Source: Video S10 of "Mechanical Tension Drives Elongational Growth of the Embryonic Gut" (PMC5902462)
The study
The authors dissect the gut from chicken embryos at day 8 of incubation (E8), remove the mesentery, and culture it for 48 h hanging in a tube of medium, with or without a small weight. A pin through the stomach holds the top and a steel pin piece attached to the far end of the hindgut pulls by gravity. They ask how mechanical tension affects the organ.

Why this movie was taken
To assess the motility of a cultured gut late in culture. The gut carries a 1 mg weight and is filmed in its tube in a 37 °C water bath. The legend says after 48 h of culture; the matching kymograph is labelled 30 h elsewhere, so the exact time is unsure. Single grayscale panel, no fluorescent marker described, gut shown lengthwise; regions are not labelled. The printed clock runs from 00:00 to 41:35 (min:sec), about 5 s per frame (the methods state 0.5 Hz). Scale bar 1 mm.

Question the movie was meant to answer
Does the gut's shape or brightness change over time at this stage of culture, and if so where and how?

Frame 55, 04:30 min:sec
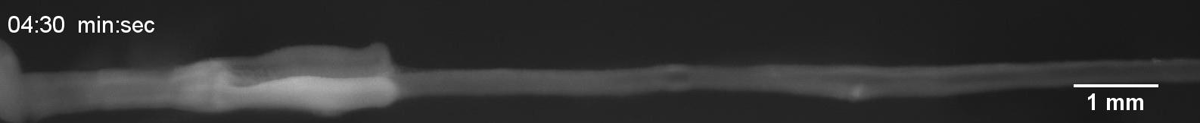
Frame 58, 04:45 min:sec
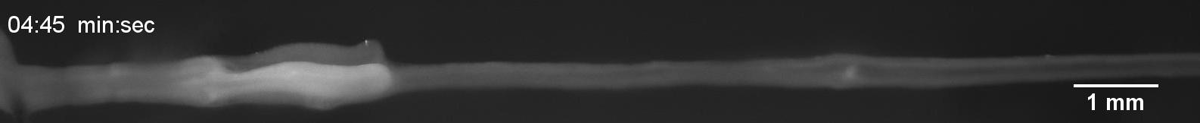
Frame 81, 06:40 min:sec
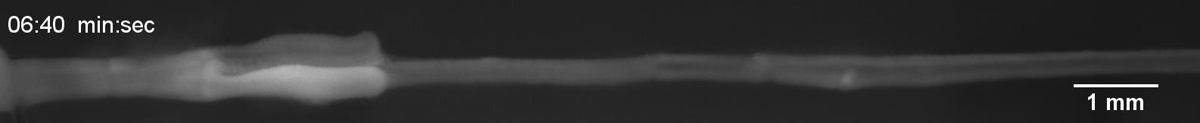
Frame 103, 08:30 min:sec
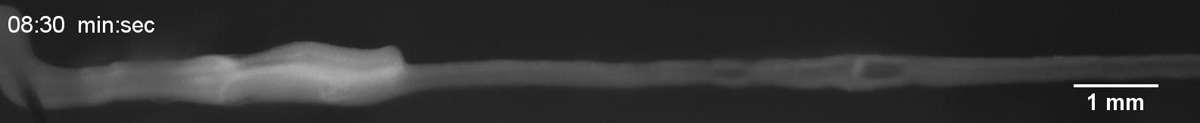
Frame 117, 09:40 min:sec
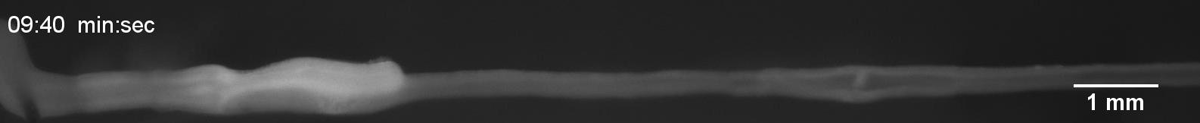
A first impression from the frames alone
Opposing contraction waves meet in a displaced zone caecal of the remnant, because mouth-side waves cross the remnant. Seen: lumen pockets are repeatedly shut from both ends in this stretch (for example 04:30, 08:30, 13:35, 18:50, 20:10, 29:40, 33:15). The remnant-side front can often be followed across the remnant first (10:40–11:40, 17:45–18:50, 26:20–27:45, 34:45–36:05). Known: in fresh embryonic chicken gut at younger stages, opposing waves annihilate near the umbilicus, and the companion 1 h movie has waves running to the remnant from both sides. Inference: in this older, cultured, weighted gut the balance of pacemakers has moved, so the mouth side captures the remnant and about 2 mm beyond it. Maturation, mesentery removal, tension or simple gut-to-gut variation could cause this.

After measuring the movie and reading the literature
Gut contraction waves often collide past yolk-stalk scar
In one cultured, weighted chick gut, opposing contraction waves often meet about 2 mm past the yolk-stalk scar, but they also meet on its mouth side, as expected if waves start at several places around the scar.

What is missing comes first. There is one gut at this stage, no unweighted movie, no fresh E10 gut and no cutting experiment, so nothing here tests a cause.

The movie shows a chick gut cultured under a 1 mg weight. The bright flap on the left is a caecum; the bright knot near x = 862 px is probably the yolk-stalk remnant (inferred from anatomy). About 5.4 mm of ileum lies between them. A contraction shuts the dark lumen, so a travelling wave is the moving end of a dark pocket.

The observation holds for this gut. In kymographs registered to the remnant, pockets close from both ends in the ileum. By eye I listed 22 closures at 1.3-2.55 mm caecal of the remnant, about 14 clearly two-sided. A strict automatic detector found 47 collisions in the visible stretch, against 19 in a shuffled null; 18 lie in the claimed stretch. But 14 lie on the mouth side of the remnant, and with a loose threshold the detector does not beat its null. The firmer evidence is the direction of travel: it reverses at 2.0 mm (bootstrap 1.7-2.3), far outside its null. The same index reverses at the remnant in S9, a gut after 1 h.

The interpretation is only partly right. Of the 22 fronts arriving from the remnant side, about 7 cross it from the mouth side, about 4 start at it, and about 11 could not be assigned. Crossing is visible in frames 120-138 and 305-320; a start at the remnant in frames 472-495. Wave origins are enriched at the remnant and 1.1-1.7 mm mouthward. This looks more like several local sources than a mouth-side pacemaker taking over, although the view ends 2.4 mm mouthward.

Published work leads one to expect this. Waves annihilate near the umbilicus at E6-E8, but at E9 sources and annihilations appear all along jejunum and ileum. Later, the jejunum-ileum border is often a source. A stochastic model gives lasting, drifting sources. This gut is nominally about E10. S9 already shows about 2 displaced collisions against roughly 17 ileal fronts reaching the remnant, by eye.

The source paper reports only that cultured guts are motile; its 1 h plot stops short of the remnant. Its later kymograph could not be matched to this movie.

The behaviour is real, but known in kind. Only the position in this one gut is new, and maturation, culture, tension and variation between guts cannot be separated.

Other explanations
1. Mouth-side pacemaker captures the remnant and the ileum beyond (the reader's view), about 0.1. For: about 7 of 22 fronts cross. Against: about 4 start at the remnant, 14 of 47 V events are mouthward, and the jejunal direction index is mixed, +0.37 to -0.41 over 0 to +2.25 mm. The field ends about 2.4 mm mouthward, so distant sources cannot be excluded.
2. Tension, mesentery removal or culture, about 0.1, untested. The paper says tension made constrictions shallower without changing frequency; it says nothing on position.
3. Gut-to-gut variation: cannot be separated from maturation, about 0.2; S9 and S10 appear to be different guts.
4. Swinging, focus or registration artefact, under 0.03. Swinging gives horizontal bands across the gut, not slanted two-sided fronts; the direction index beats its null.
5. Local closure or fading without collision: likely for some of the 8 of 22 closures that are not clearly two-sided, under 0.05 for the zone as a whole.

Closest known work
Nearest: PMC5319669 (Chevalier 2017, opened). E6-E8 waves from stomach/duodenum and hindgut annihilate near the umbilicus; at E9 nucleation and annihilation occur along jejunum and ileum. Same: waves, collisions, spreading origins. Differs: fresh guts up to E9; no collision positions in the passages I read.
PMC8874353 (Shikaya 2022, opened): maps wave origins E8-E12, often at the jejunum-ileum border. Differs: maps origins, not collisions; no weight.
PMC9465477 (Chevalier 2022 commentary, opened): stochastic nucleation with refractory period and annihilating waves gives lasting, drifting origins.
PMC5902462 (source, opened): not described.
PMC11903454, PMC10245550 and PMC8206791 appeared in searches, not opened. PMC articles only; the 2019 and 2020 Chevalier papers on later stages were not read.
Left as new: the measured position, near -2 mm, in one weighted cultured gut.

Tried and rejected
Width, maximum and summed-brightness kymographs were dominated by swinging. Brightest-spot registration was noisy (r = 0.39) and replaced by template correlation (r = 0.83). Automatic tracing of single fronts jumped between fronts and did not beat random starts. The V detector fails at a loose threshold and misses some visible closures (e.g. near the movie end, which it excludes); it is not usable on S9. No by-eye match of S10 to the Fig 7b 30 h kymograph.

